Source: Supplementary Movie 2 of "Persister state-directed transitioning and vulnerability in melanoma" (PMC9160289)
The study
The authors work on the histone demethylase KDM5B in melanoma cells. They change its level with a doxycycline-inducible gene or with a small compound, Cpd1, chosen in a screen for compounds that alter KDM5B expression, and test what this does to cell growth, division and identity.

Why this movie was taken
It is one of three matching time-lapse films of the human melanoma line WM3734 (BRAF V600E, PTEN deleted), treated with DMSO, Neg4 or Cpd1. This one shows cells in 10 µM Neg4, a structural relative of Cpd1 used as its negative control. It is a single panel of transmitted-light (phase-contrast-like) images without fluorescent markers; grey levels do not report any particular protein. The methods give a Zeiss Axio Observer.Z1 at ×10 magnification, an image every 5 min over 5 days. The file has only 126 frames, so it probably skips images; the exact frame interval is not stated. No clock or scale bar is visible in the frames seen.

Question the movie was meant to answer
How do the number of cells and their divisions, from rounding to separation of the daughters, behave over days in the control compound?

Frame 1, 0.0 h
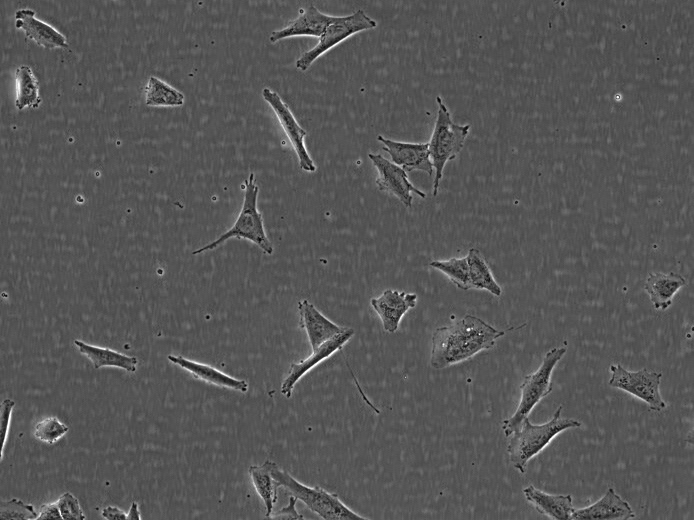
These are WM3734 human melanoma cells crawling and growing on a culture surface. BRAF V600E keeps MAPK signalling on, and loss of PTEN releases the PI3K–AKT brake, so both pathways push the cells through the cycle. A cell in interphase stays spread, held by adhesions and pulled into shape by actin and myosin. To divide, it normally loosens its adhesions and rounds up, segregates its chromosomes, pinches in two, and the daughters flatten again. In melanoma, high KDM5B, which removes methyl marks from histone H3 lysine 4, has been linked to a slow-cycling state. Neg4 is the negative control for Cpd1, so this film should show how the line proliferates when KDM5B is not deliberately shifted.

The population starts sparse, with roughly 35 cells alone or in twos and threes and plenty of free surface, so crowding should not yet limit growth. Nearly all are attached and in interphase: spindles, tripods and broad polygons with ruffled or spiky edges, some with a visible nucleus. Long tails suggest cells that are migrating. The touching pairs may be recent sisters or chance contacts. No cell is clearly rounded for mitosis; one small, bright, compact cell near the lower left could be entering or leaving division, or just poorly spread.

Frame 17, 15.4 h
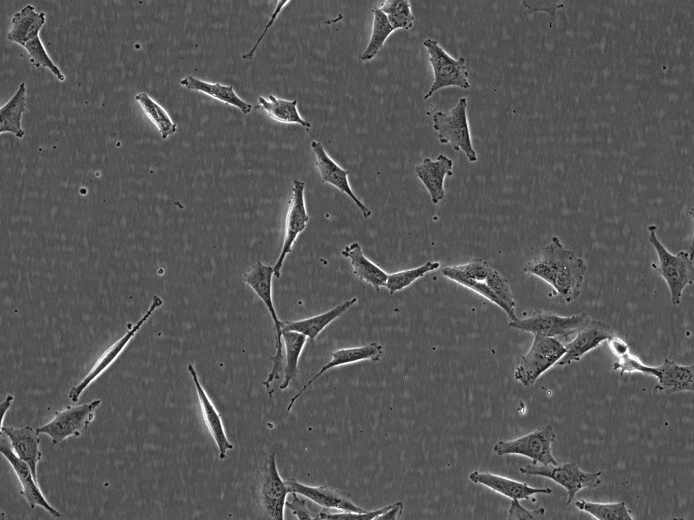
The population is cycling: several cells divided and their daughters flattened again, taking the field from about 35 to the mid-40s, though migration across the borders blurs that gain. One cell of the upper trio has rounded by 2.9 h, still trailing a retraction fibre, and two small sisters replace it by 4.8 h. The large granular cell and its elongated neighbour are both rounded at 7.7 h; four spread cells occupy the spot by 10.6 h, two large with granules and two smaller, which suggests that each divided once. This shared timing may be chance. Rounding and re-spreading fit within about three hours, brief beside interphase, probably because Cdk1 drives adhesion loss and cortical tension, then its inactivation permits cytokinesis and re-adhesion.

At 15.4 h the bright linked bodies beside those cells are probably another late division, though blebbing death is possible. The compact lower-left cell simply flattened, so it was not entering mitosis. Sisters stay in contact for hours, then often migrate apart.

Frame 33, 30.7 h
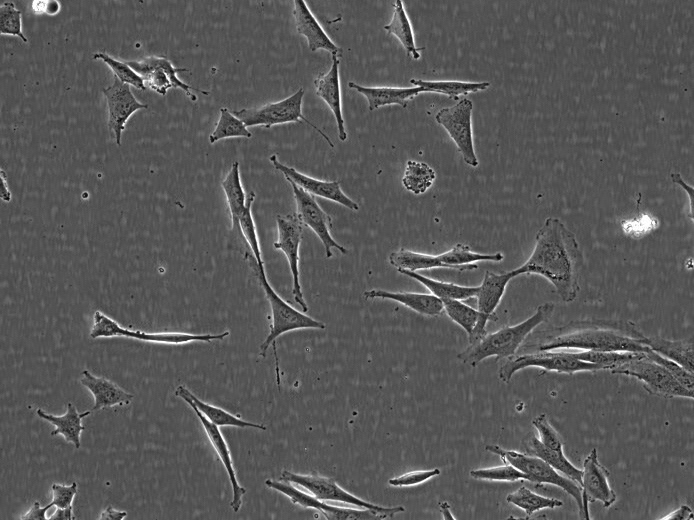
The cells keep proliferating out of step, lifting the field from the mid-40s to roughly 55–60, though border crossings still blur the gain. The linked bright bodies give way to spread cells by 18.2 h, so they were most likely dividing, not dying. At 18.2 h several cells are rounded or separating: a lower-left spindle cell has become a ball, and by 20.2 h two daughters stand there. Another spindle rounds at 25.9 h and is two elongated cells by 27.8 h. Mitosis remains quick, so Neg4 shows no general block.

Sister contact varies: the 20.2 h pair still touches ten hours later, whereas sisters separating at 27.8 h have moved apart by 30.7 h, probably reflecting differences in motility and adhesion. The lower-right cells now align in bundles, perhaps through contact guidance.

At 30.7 h, the ragged bright body at right was a smooth, tethered ball an hour earlier, so it is probably in late division. The ball at the top edge behaves differently: round since 24.0 h, far longer than the other mitoses, it now carries one large, clear bleb and is probably dying.

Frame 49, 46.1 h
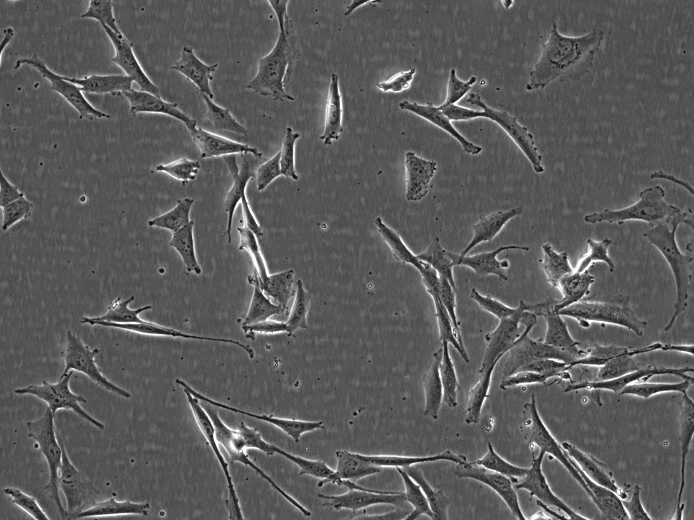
The cells keep dividing asynchronously, taking the field from 55–60 to roughly 85–95. Even with migration across the borders, that suggests about one doubling every 35 h since the start, with no sign of arrest in Neg4. The triangular cell under the upper pair is a ball at 35.5 h and two flattened sisters by 38.4 h. In the central bundle, a cell rounded at 41.3 h is replaced by an elongated pair. By 46.1 h, three small cells stand where the large granular cell and its neighbour were; the large one probably just divided.

The ragged body at right was indeed dividing: two linked, spread daughters stand there by 31.7 h. The ball at the top edge never flattens; it stays round and blebbed until 34.6 h, then vanishes without daughters, so it probably died and detached.

Not every cell cycles alike: the rough, compact cell at centre persists alone and finally flattens without dividing, perhaps slow-cycling or poorly adherent. It appears to be the sister, born near 5 h, of the triangular cell that divided at 35.5 h, so even sisters can keep different time. Cells on the right now overlap and bundle, but open surface remains and mitoses continue, so crowding is not yet visibly limiting growth.

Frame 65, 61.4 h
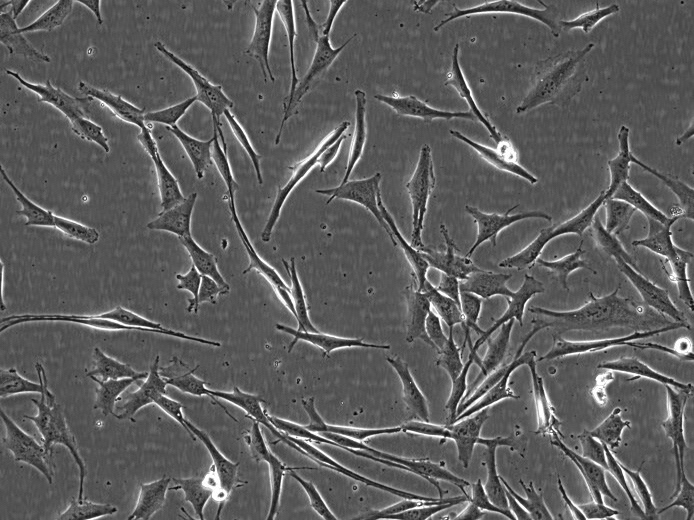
The population keeps cycling out of step, rising from 85–95 cells to roughly 110–125. Overlap and border crossings blur the count, but it fits the earlier doubling of about 35 h, so Neg4 still shows no general slowdown. Two neighbours in the upper-left chain are rounded or splitting at 49.0 h and re-spread by 50.9 h. The broad, flat cell alone at upper right is a ball at 49.9 h and two spread daughters by 51.8 h, one of which flattens broadly again. A ball inside the crowded central bundle at 56.6 h has flattened by 58.6 h, so contact with neighbours does not prevent mitotic rounding.

The lone granular cell at centre, which I called perhaps slow-cycling, contracts and blebs at 50.9 h and is a ball beside a spreading body at 51.8 h. By 53.8 h two spindles seem to lie flush there, parted by a bright seam, so it probably divided and was delayed rather than arrested, about 15 h behind its likely sister.

One cell on the right behaves differently: it stays shrunken and blebbed from 51.8 to 58.6 h, far longer than the usual mitosis, swells clear blisters at 59.5 h and leaves no evident daughters, so it probably died. The ragged body lower down at 61.4 h is another cell, still spread an hour earlier and perhaps dividing. Long parallel bundles now dominate the lower field, probably aligned by contact guidance.

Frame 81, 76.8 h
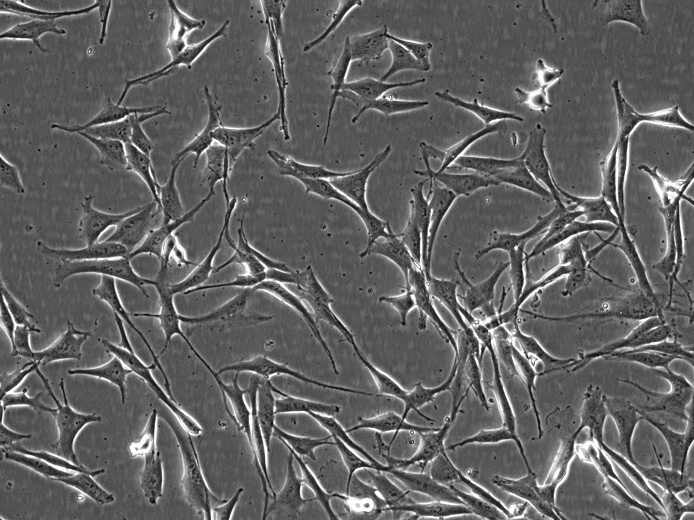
The cells keep dividing out of step in Neg4, reaching roughly 140–160. That is near the earlier 35 h doubling, though heavy overlap now makes the count rough. Four or five round or splitting cells at 64.3 h, three clustered ones in the lower bundle at 66.2 h and a pair below them have all flattened by 69.1 h, so mitosis is still quick. A lone ball in open space at 69.1 h gives way to small spread cells by 72.0 h. The ragged body seen at 61.4 h is replaced by spread cells by 64.3 h, so it was most likely dividing.

Cycle timing varies between cells. The broad, flat daughter left at upper right by the 49.9 h division stays spread until 74.9 h and is a ball by 75.8 h; at 76.8 h two bright linked bodies replace it, probably daughters separating. Its lineage thus rounded twice about 26 h apart, so a broad, quiet cell can simply be in a normal interphase. Its equally flat counterpart on the right has not visibly rounded since at least 52.8 h, so it may be slow-cycling; by 76.8 h it is only drawing in one end.

Cells now pile over one another in the central bundle, where small bright fragments may be debris, while the lower bundles loosen into a mesh: alignment is dynamic, and crowding has not visibly stopped division.

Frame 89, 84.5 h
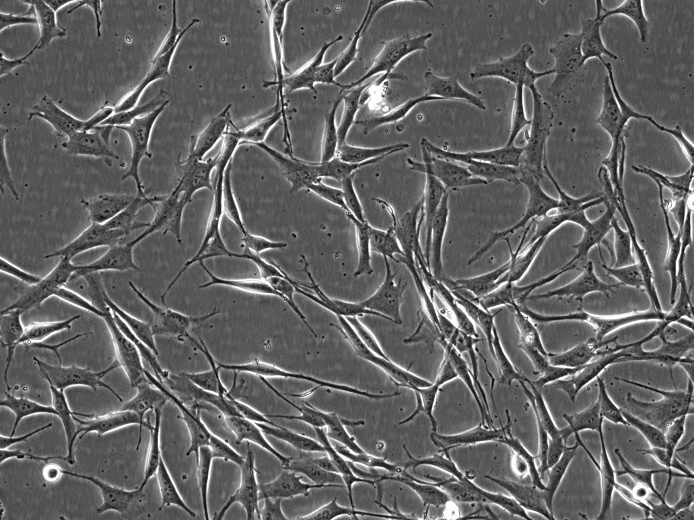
The population keeps dividing out of step in Neg4, with roughly 160–185 cells now; overlap makes the count rough, but it still fits a doubling near 35 h. The linked bodies at upper right were indeed daughters: they re-spread into two star-shaped cells by 77.8 h, completing that lineage's second division in about 26 h. The flat counterpart on the right has drawn its body to one end, trailing a long process, still without visible rounding.

A ragged doublet below the central bundle at 79.7 h probably marks cytokinesis. Two neighbours in the left-central chain are bright and contracted at 80.6 h and rounded or splitting at 81.6 h; one body stays round at 83.5 h, and only flat cells remain by 84.5 h. Several other cells are rounded at 84.5 h, some inside the dense lower field, so crowding has not stopped mitotic entry. The ragged body in the upper cluster may be finishing division or blebbing in death.

Spindle cells now form longer diagonal streams across the lower left, probably because neighbours steer one another's migration.

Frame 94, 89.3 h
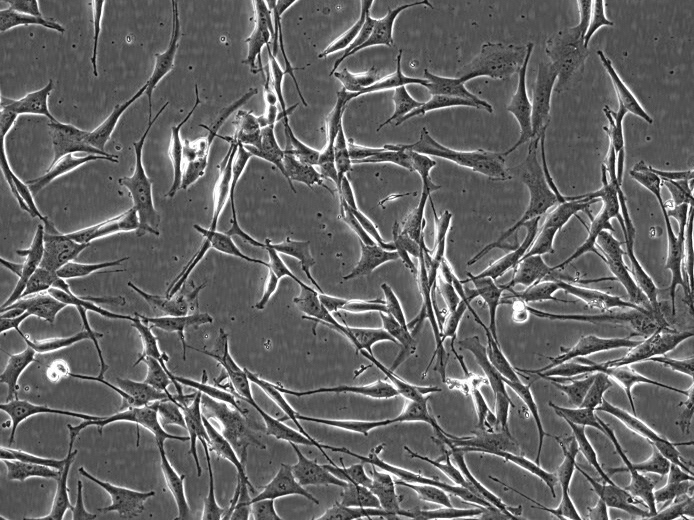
The cells pass through an especially busy run of divisions: seven or eight are round or splitting at 87.4 h, and about as many at 88.3 h, mostly different cells. With a 35 h doubling and about an hour spent rounded, only four or five would be expected at once, so this is probably a chance cluster rather than synchrony. The count is perhaps 175–200, blurred by overlap.

The triangular cell in the central gap shows the pace: still attached but narrowing at 87.4 h, it is a cleaving doublet by 88.3 h, its tail retained, and flat cells replace it by 89.3 h. Keeping that tail probably guides where daughters re-spread. The upper cluster's ragged body gave way to small spread cells by 85.4 h, so it was most likely finishing division.

At 89.3 h, doublets at left and right are probably dividing; ragged bodies at upper left and below the central bundle could be late divisions or blebbing deaths. The lower-left streams have loosened into a mesh.

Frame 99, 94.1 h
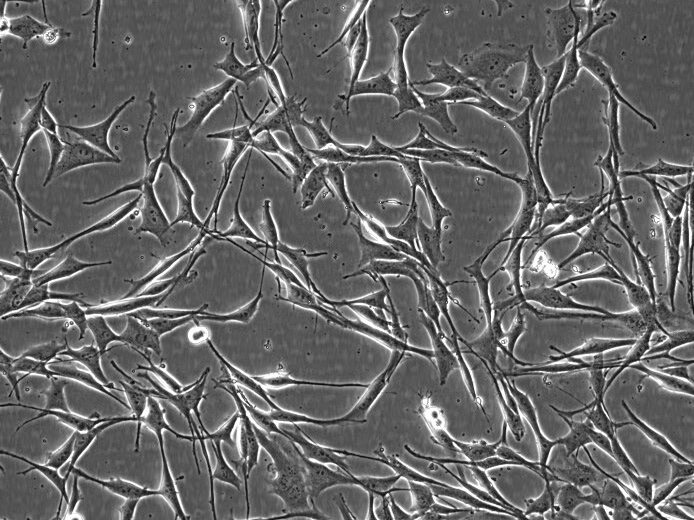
The cells keep dividing out of step in Neg4, but the cluster of mitoses has eased: about four or five are round or splitting at 94.1 h, the number expected for a 35 h doubling, so the burst was probably chance. The count is perhaps 190–220, blurred by overlap. Both doublets from 89.3 h and both ragged bodies gave way to spread cells by 91.2 h, so those were most likely divisions, not deaths.

Two distant cells, beside the left-hand pair and in the upper horizontal chain, each round at 90.2 h, cleave at 91.2 h and re-spread by 92.2 h. Entry is just as quick: a flat cell in the central gap narrows at 93.1 h and is a ball at 94.1 h. A doublet below the central bundle stays bright from 93.1 to 94.1 h, probably still re-attaching. The small granular ball at upper left, round since 92.2 h, could be dying. Spindle cells now form longer bundles across the central gap and mid-left.

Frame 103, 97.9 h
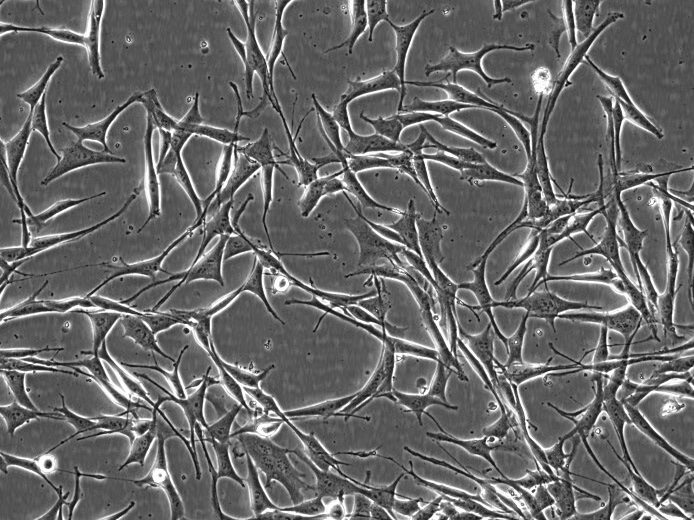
The cells go on dividing out of step in Neg4, with about five or six round or splitting at 97.9 h, near what a 35 h doubling predicts; overlap hides any small change in the count, perhaps 200–230. The ball in the central gap has already given way to spread cells by 95.0 h, and the doublet below the central bundle has flattened by 97.0 h, so it was re-attaching.

The spindle stretched across the central gap rounds at 96.0 h, still tethered by a fine fibre; small bright cells cluster there at 97.0 h and have mostly re-spread by 97.9 h, although a neighbour dividing beside it blurs which daughters are whose.

The granular ball at upper left is gone by 97.9 h, its fate unclear. A granular body at lower right came in across the border at 95.0 h, already compact, and drifts in an open gap without attaching, so it is probably a detached, dying cell or debris. The new ragged body at upper right could be dividing or blebbing in death.

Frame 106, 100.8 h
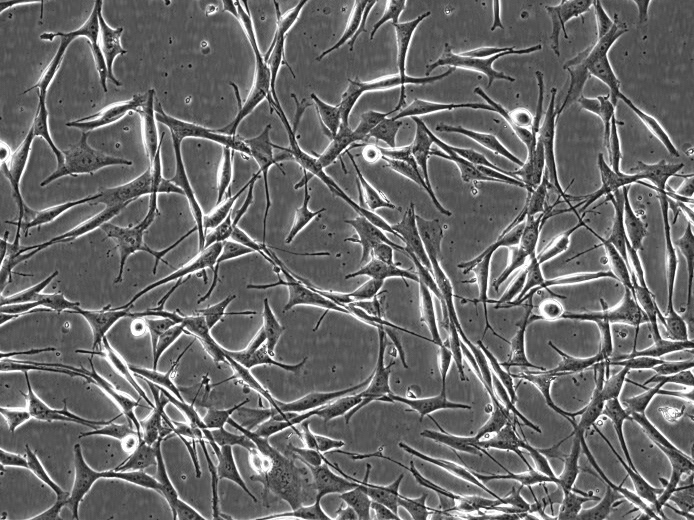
The cells keep cycling without a visible slowdown in Neg4, and a new wave of mitotic entry shows at 100.8 h: six balls and one doublet, against four or five expected from a 35 h doubling, so probably chance again. Most rounded within the last hour. A granular cell in the left chain and the broad granular cell on the right are both still spread at 99.8 h and spherical by 100.8 h, so large, flat cells also detach quickly, probably as Cdk1 dismantles adhesions, as shown in other cells [PMC9106588], and stiffens the cortex.

Exit is equally brisk. A cell at the left edge of the central gap is a ball at 98.9 h, two small ragged cells at 99.8 h and flattened by 100.8 h. A ball on the right at 99.8 h gives way to side-by-side elongated cells, probably sisters.

The ragged upper-right body yielded spread cells by 98.9 h, favouring division over death. The lower-right granular body, compact and unattached for nearly six hours without daughters, is more likely dying or debris.

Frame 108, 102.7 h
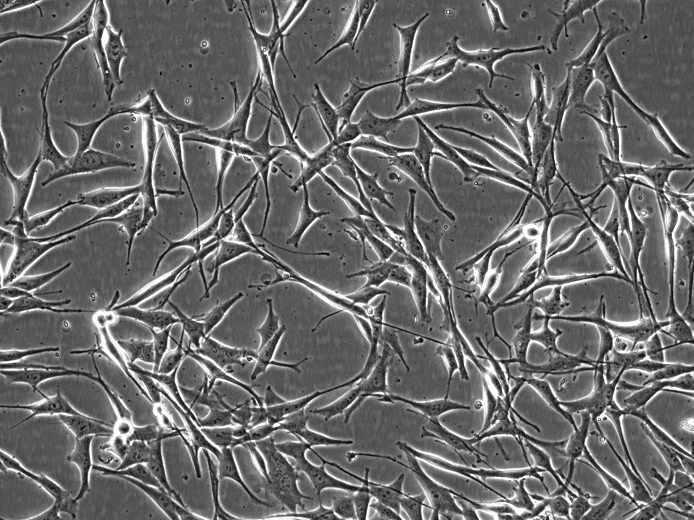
The cells complete most of the mitoses they had begun at 100.8 h, so in Neg4 rounding leads on to cleavage without visible arrest. The broad granular cell on the right, a sphere at 100.8 h, is splitting into ragged halves at 101.8 h, and two small star-shaped cells stand there by 102.7 h. The ball at upper right is a doublet at 101.8 h and spread cells replace it by 102.7 h; the upper-central ball also gives way to flat cells.

Entry continues. The triangular cell at a junction in the left network is spread at 100.8 h, a ball at 101.8 h and a cleaving doublet by 102.7 h, still wedged among its neighbours, and a cell in the bundle below follows the same course. The lower-left site still holds a ball, now with a ragged body beside it: either a slower mitosis or a second cell rounding beside new daughters.

The lower-right granular body, compact for nearly eight hours, has drifted back toward the edge without producing daughters, consistent with a detached, dying cell or debris.

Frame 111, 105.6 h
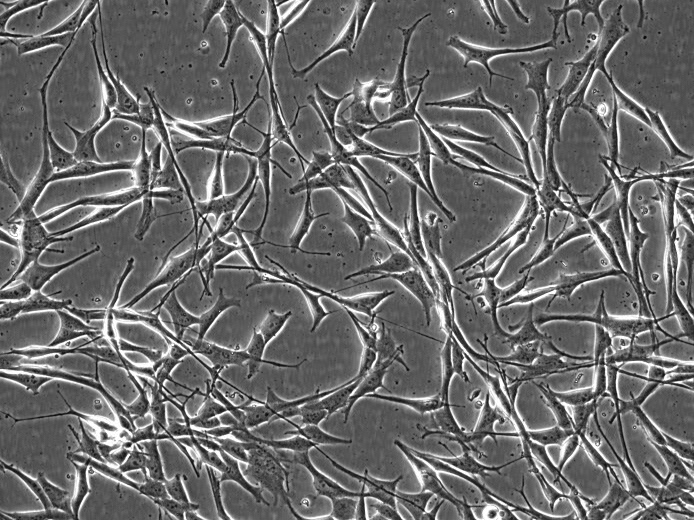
The cells finish the mitoses in progress and few new ones begin: at 105.6 h there is one clear ball, at the lower edge, plus two sites still re-spreading. With four or five expected, this is probably a chance lull after the 100.8 h wave; one dip cannot show that crowding or Neg4 is slowing entry.

Exit is fast but variable. The doublet at the left network junction becomes two re-spreading cells by 103.7 h, and the right-hand ball cleaves at 103.7 h and yields spindles at 104.6 h. A new ball in the left network rounds, splits and flattens between 103.7 and 105.6 h. The upper-central pair instead stays round from 103.7 to 104.6 h, then opens into curved, ragged edges, probably as adhesions and protrusions rebuild. The lower-left ball gives two rounded bodies by 103.7 h, still ragged at 105.6 h, so re-adhesion there is slower.

The lower-right granular body leaves view by 104.6 h, its death unconfirmed. A small granular body at upper right could be dying or debris.

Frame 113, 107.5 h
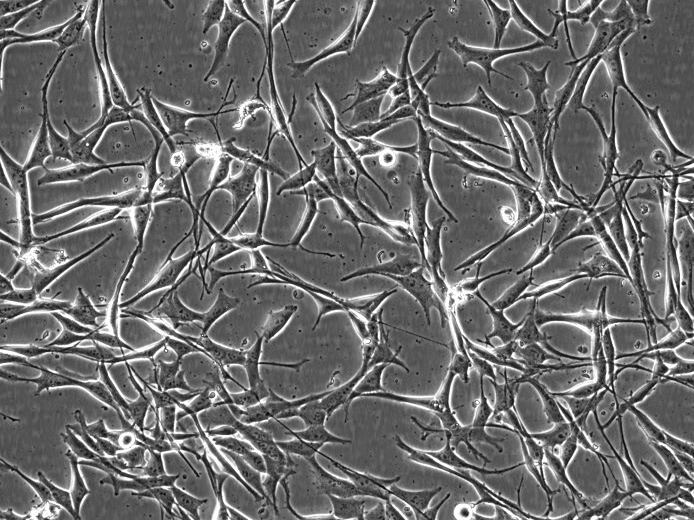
The cells re-enter mitosis after the brief lull, so neither Neg4 nor crowding was shutting off entry. About five round bodies and as many ragged ones stand out at 107.5 h, against one clear ball two hours earlier. Most appeared within the last hour, including a smooth ball below the upper-central group and another in the lower-left bundle. The ragged bodies on the central bundle, in the left network and at the left edge are probably late divisions or re-spreading daughters, though blebbing death remains possible.

Earlier divisions finish: the upper-central pair has become flat, star-shaped cells, and the slow lower-left daughters flattened by 106.6 h.

Two cells in the left network also join up. The lower one lengthens its process across the gap at 106.6 h and meets its neighbour's tip by 107.5 h, probably by actin-driven extension and new adhesions. The upper-right granular body had lost its bright, rounded form by 106.6 h without evident daughters, favouring debris or a dying cell.

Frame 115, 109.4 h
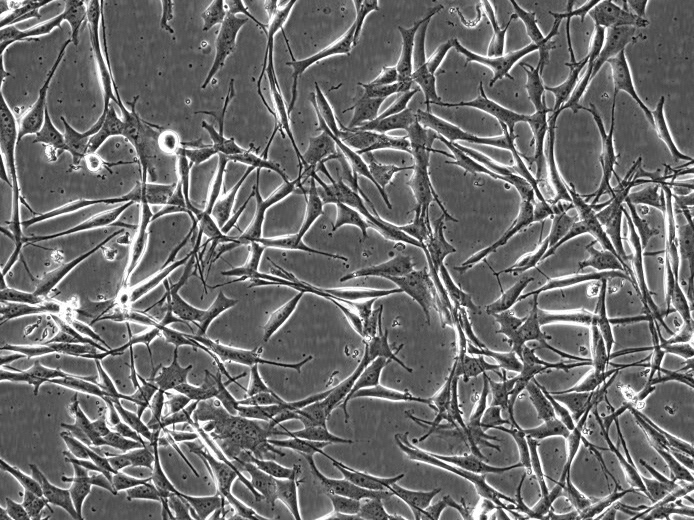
The cells finish most of the mitoses begun by 107.5 h while others enter, so Neg4 still shows no arrest. The smooth ball below the upper-central group has given way to spread cells by 108.5 h, and the lower-left ball turns ragged and then flattens. The ragged body on the central bundle also re-spreads, fitting a late division.

Entry stays fast: in the left network, a long spindle is a ball by 108.5 h, trailing a retraction fibre. By 109.4 h it shows ragged edges, perhaps re-attaching, while a larger ball has appeared nearby and a narrowing cell has rounded at a junction below. The lower-right ragged body persists from 108.5 h, its fate unclear.

The left-edge ragged material now looks partly like debris: small granular bodies remain loose there without evident daughters.

In the central gap, a short, isolated cell at 108.5 h stretches into a spindle reaching the bundle above, probably by actin-driven protrusion and new adhesion.

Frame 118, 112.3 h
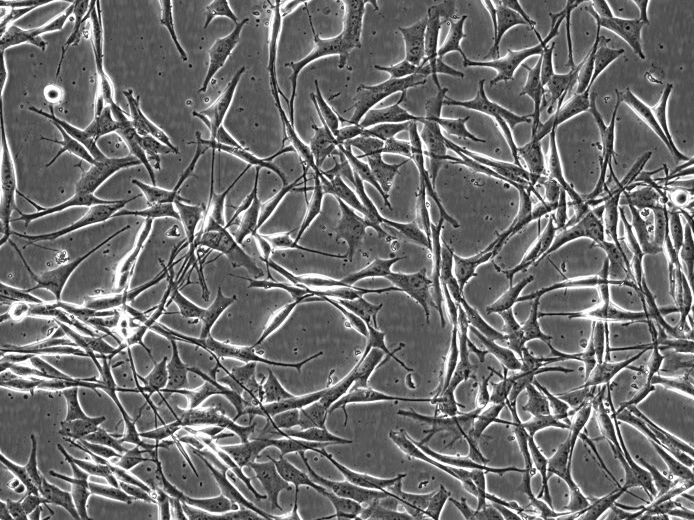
The cells keep passing quickly through mitosis in Neg4, with no visible arrest: three clear balls at 112.3 h, perhaps one or two less certain ones, close to what a 35 h doubling predicts. The large ball in the left network cleaves at 110.4 h, its daughters flatten by 111.4 h, and they are elongating side by side by 112.3 h. A top-edge cell also rounds, turns ragged and flattens within two hours.

The long spindle in the left network pulls its body into a ball at its lower end by 111.4 h but keeps its upper process attached. By 112.3 h elongated cells, probably two sisters, lie along that same line, supporting the idea that retained attachments guide re-spreading. The smaller ragged ball beside the large one gives way to a flat cell by 110.4 h, so it was re-attaching.

The lower-right ragged body shrinks by 111.4 h and is gone by 112.3 h without evident daughters, perhaps a dying cell. One granular body near the left edge stays loose and unchanged, favouring debris.

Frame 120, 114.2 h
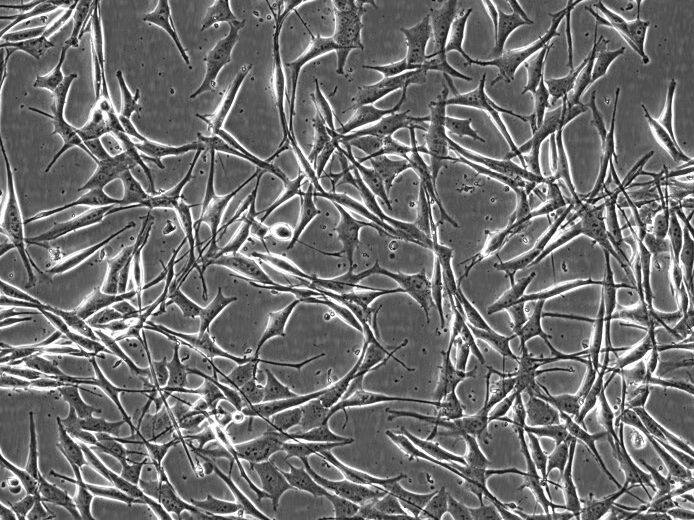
The cells finish the mitoses in progress at 112.3 h and start only a few new ones, so divisions in Neg4 still run to completion. The isolated upper-left ball shows this best: it is two round daughters by 113.3 h, and by 114.2 h flat, branched cells stand there, touching the network below. The left-edge and right-hand balls have given way to spread cells by 113.3 h, and the ragged cell in the left bundle flattens too, consistent with late division.

A second upper-left cell rounds by 113.3 h and is still bright but changing shape at 114.2 h, probably cleaving or re-attaching. In the central gap, a contracted, star-shaped cell has become a ball by 114.2 h. A small round body in the lower bundle could be a daughter or a dying cell. This sparse moment resembles earlier lulls and does not establish slowing.

Near the left edge, a triangular cell draws in its lower corner and narrows into a spindle by 114.2 h, probably through adhesion release and actomyosin contraction during migration, though early mitotic retraction is possible.

